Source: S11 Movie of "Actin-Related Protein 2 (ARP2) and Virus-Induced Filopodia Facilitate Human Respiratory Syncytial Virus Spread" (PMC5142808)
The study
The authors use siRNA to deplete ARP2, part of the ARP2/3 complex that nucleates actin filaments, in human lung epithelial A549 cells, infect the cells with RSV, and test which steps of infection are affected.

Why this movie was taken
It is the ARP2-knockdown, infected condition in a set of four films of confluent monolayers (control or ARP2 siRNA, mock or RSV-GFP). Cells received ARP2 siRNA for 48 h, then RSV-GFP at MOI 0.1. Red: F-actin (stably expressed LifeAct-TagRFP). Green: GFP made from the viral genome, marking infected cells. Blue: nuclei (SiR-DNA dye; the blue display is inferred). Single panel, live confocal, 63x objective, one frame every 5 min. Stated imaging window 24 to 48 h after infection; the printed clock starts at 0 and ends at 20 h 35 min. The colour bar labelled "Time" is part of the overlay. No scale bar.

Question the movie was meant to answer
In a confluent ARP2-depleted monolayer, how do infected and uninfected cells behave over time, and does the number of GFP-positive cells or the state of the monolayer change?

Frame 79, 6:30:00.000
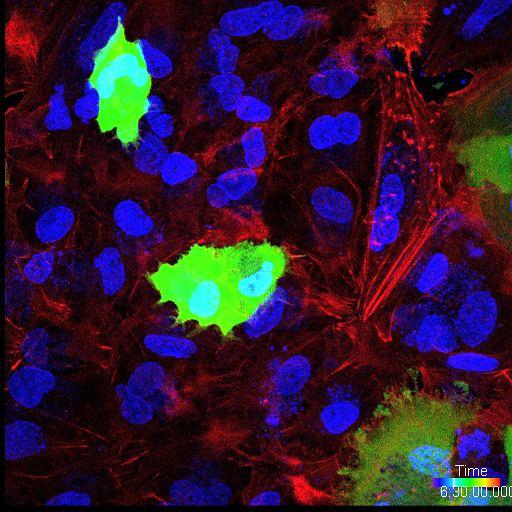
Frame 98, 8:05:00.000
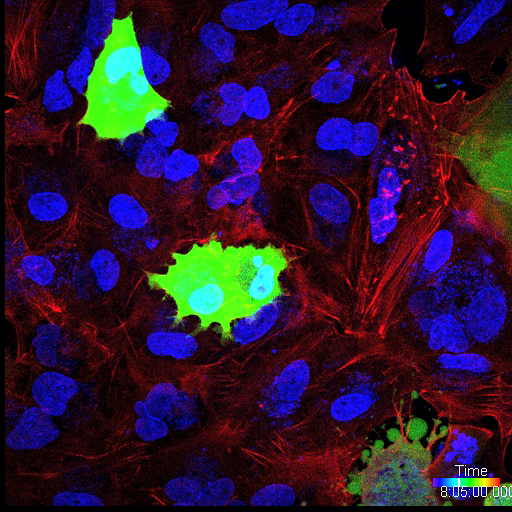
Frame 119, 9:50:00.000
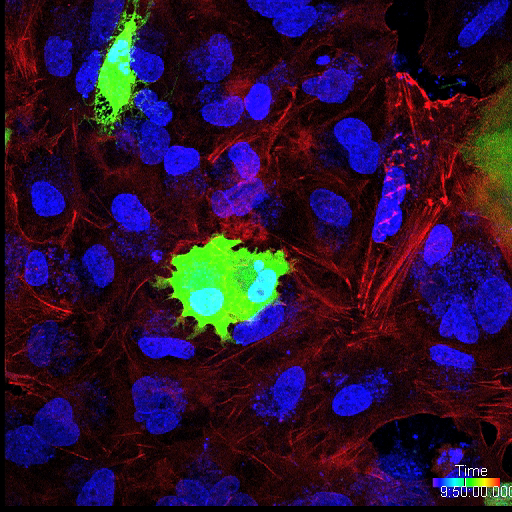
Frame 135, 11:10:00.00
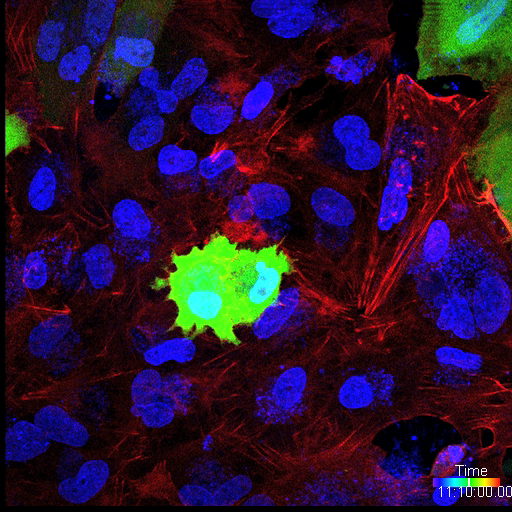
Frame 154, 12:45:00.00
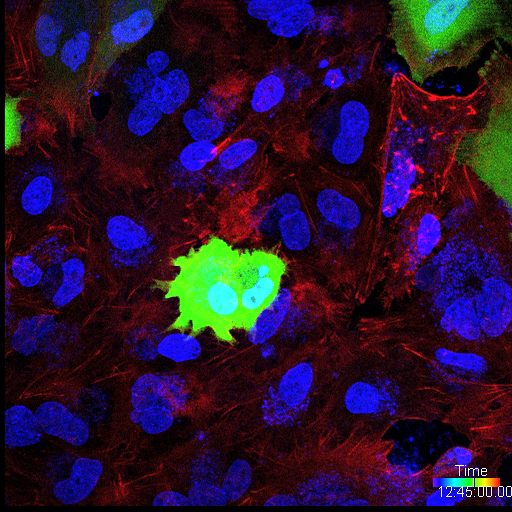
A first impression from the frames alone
Loss of one frayed infected cell coincides with even GFP filling of three neighbours. The lacy cell is present at 9 h 55 min and gone at 10 h, when three adjoining dark cells show diffuse GFP, nuclei included. New viral expression should not switch on synchronously, and engulfed debris should stay punctate. Fusion through threads still attached to the neighbours is my leading reading. Alternatives are resealed membrane wounds taking up released GFP, or mechanical rupture of a shared membrane. If fusion can accompany or cause collapse of the donor, some apparent infected-cell deaths would be handovers of cytoplasm. This is one event in one field.

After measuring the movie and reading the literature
Dying infected cell empties into touching neighbours
In one of six infected-cell losses examined, a dying virus-infected lung cell vanished within one five-minute frame and three touching areas of cells filled with its green protein, which fits direct transfer of cell contents better than three new infections, although the route was not seen.

What is missing first: nothing in these films marks membranes, pores, cell death or viral protein, and five minutes is too coarse to order the steps. The route of transfer is therefore untested, and the main event is one of one.

An infected cell at upper left of this ARP2-depleted monolayer frays for about 40 minutes while its nucleus shrinks and breaks up. Between frames 120 and 121 it collapses and three adjoining territories turn diffusely green, nuclei included. In an unselected ring around the donor 54% of pixels brighten, against 0% for the same cell just before. No splice or gain change is seen. The observation is confirmed, with two corrections: the territories hold more than three nuclei, and a remnant lingers.

The green protein almost certainly came from the donor. A newly expressing cell in the same field takes hours to brighten, and debris is visible separately as specks. 

How it crossed is less certain. RSV fusion is active here: siARP2 does not reduce syncytia, S12 shows a neighbour filling within two frames while the donor dims, and S11 has a fill beside a surviving bright cell at frames 3-5. Release into the medium is weakened because another cell lysed over frames 98-103 and loaded none of its surroundings. That is a single control with looser contact. The first reader's idea of transfer through threads gains no support: the one other rupture of threads filled nobody. 

Of six losses examined, two show clear transfer: this one, and one in S2, where a single neighbour rises gradually as the donor frays and stops when it disappears. That neighbour was already creeping up beforehand. S10 is ambiguous, and the mock film has no step events. So this is not a general fate of dying cells.

The recipients did not merge at once: their levels differ and the lower one fades within an hour. But the other two blend in brightness from about frame 190, so I no longer say that they stay distinct. Brief fusion pores, tears and resealed wounds all remain possible.

The paper reads neighbours turning green as spread and does not describe this event in the passages and Figs 7, 8, 9 and S2 that I viewed. Rapid GFP flow between cells is known for measles, and RSV syncytia are textbook. What is left is modest: filling of several neighbours at the moment of an infected donor's collapse, seen once.

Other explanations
1. Wounded neighbours resealing around released GFP: about 15%. For: donor was dying; C lost GFP within an hour. Against: 0.0% of ring pixels loaded when the lower-right cell lysed, but that is one control and its neighbour contact was looser. 
2. Tearing of shared membrane, or pre-existing bridges or nanotubes: about 15%. Fits the timing; nothing seen separates it from viral fusion. The one other thread rupture gave no filling. 
3. New viral expression: about 2% for the frame-121 step. A slow-onset cell goes 10.7 (frame 154), 41 (190), 70 (226). Later brightening of B could be new expression. 
4. Engulfment: about 3% as the source of diffuse signal; it should stay punctate. Specks and a bright nuclear fragment beside A's nucleus suggest it may accompany transfer. 
5. Focus, glare, splice or compression: about 2%. 
6. Gap junctions: GFP is too large (established knowledge). 
The remaining 8% is unassigned.

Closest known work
Nearest opened: PMC6879720 (passages), measles in human airway epithelium. It recounts that cytosolic GFP 'rapidly flows' from infected into adjacent cells, suggesting pores without syncytia. Same: rapid cytosol transfer by a virus of a related group. Differs: measles, polarised primary cells, and no link to donor death in the passages read. 
PMC5142808 (source, opened): RSV syncytia counted; event not described. 
PMC13712803 (opened by keyword only): no match for live imaging, death or neighbour terms. 
Abstracts or openings only: PMC5040343 and PMC10653870 (metapneumovirus direct spread through extensions); PMC3749528 (RSV F fuses infected with adjacent cells). 
Left as new: the coincidence of RSV donor collapse with filling of several territories, seen once, and with one recipient in S2.

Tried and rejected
Measurements against or not helping: 
- Lower-right lysis and central thread rupture: no loading (0.0 and 0.2%). They weaken release and thread models. Bottom-edge collapse: 3.1% of ring pixels, next to an already green cell; not counted. 
- S2 centre donor loss: 3,869 px gained more than 6 units against 15,732 for the right donor; not separated from cell movement or debris, so unresolved. 
- S10 looked like a repeat, but one recipient rose almost linearly 8.6 to 60.7 over frames 27-108, like new expression; not counted. 
- Earlier claim that A and B keep different levels to the end: withdrawn. In the upper-left green area the median drifts 17.6 (frame 122) to 34.7 (frame 240) and the two groups blend from about frame 190. 
- A's box rose 41 to 51 over frames 121-125, after the main collapse. 
- S11 hits at 124-128 look like cell movement and S2 hits at 153 and 171 like view jumps; not checked frame by frame.

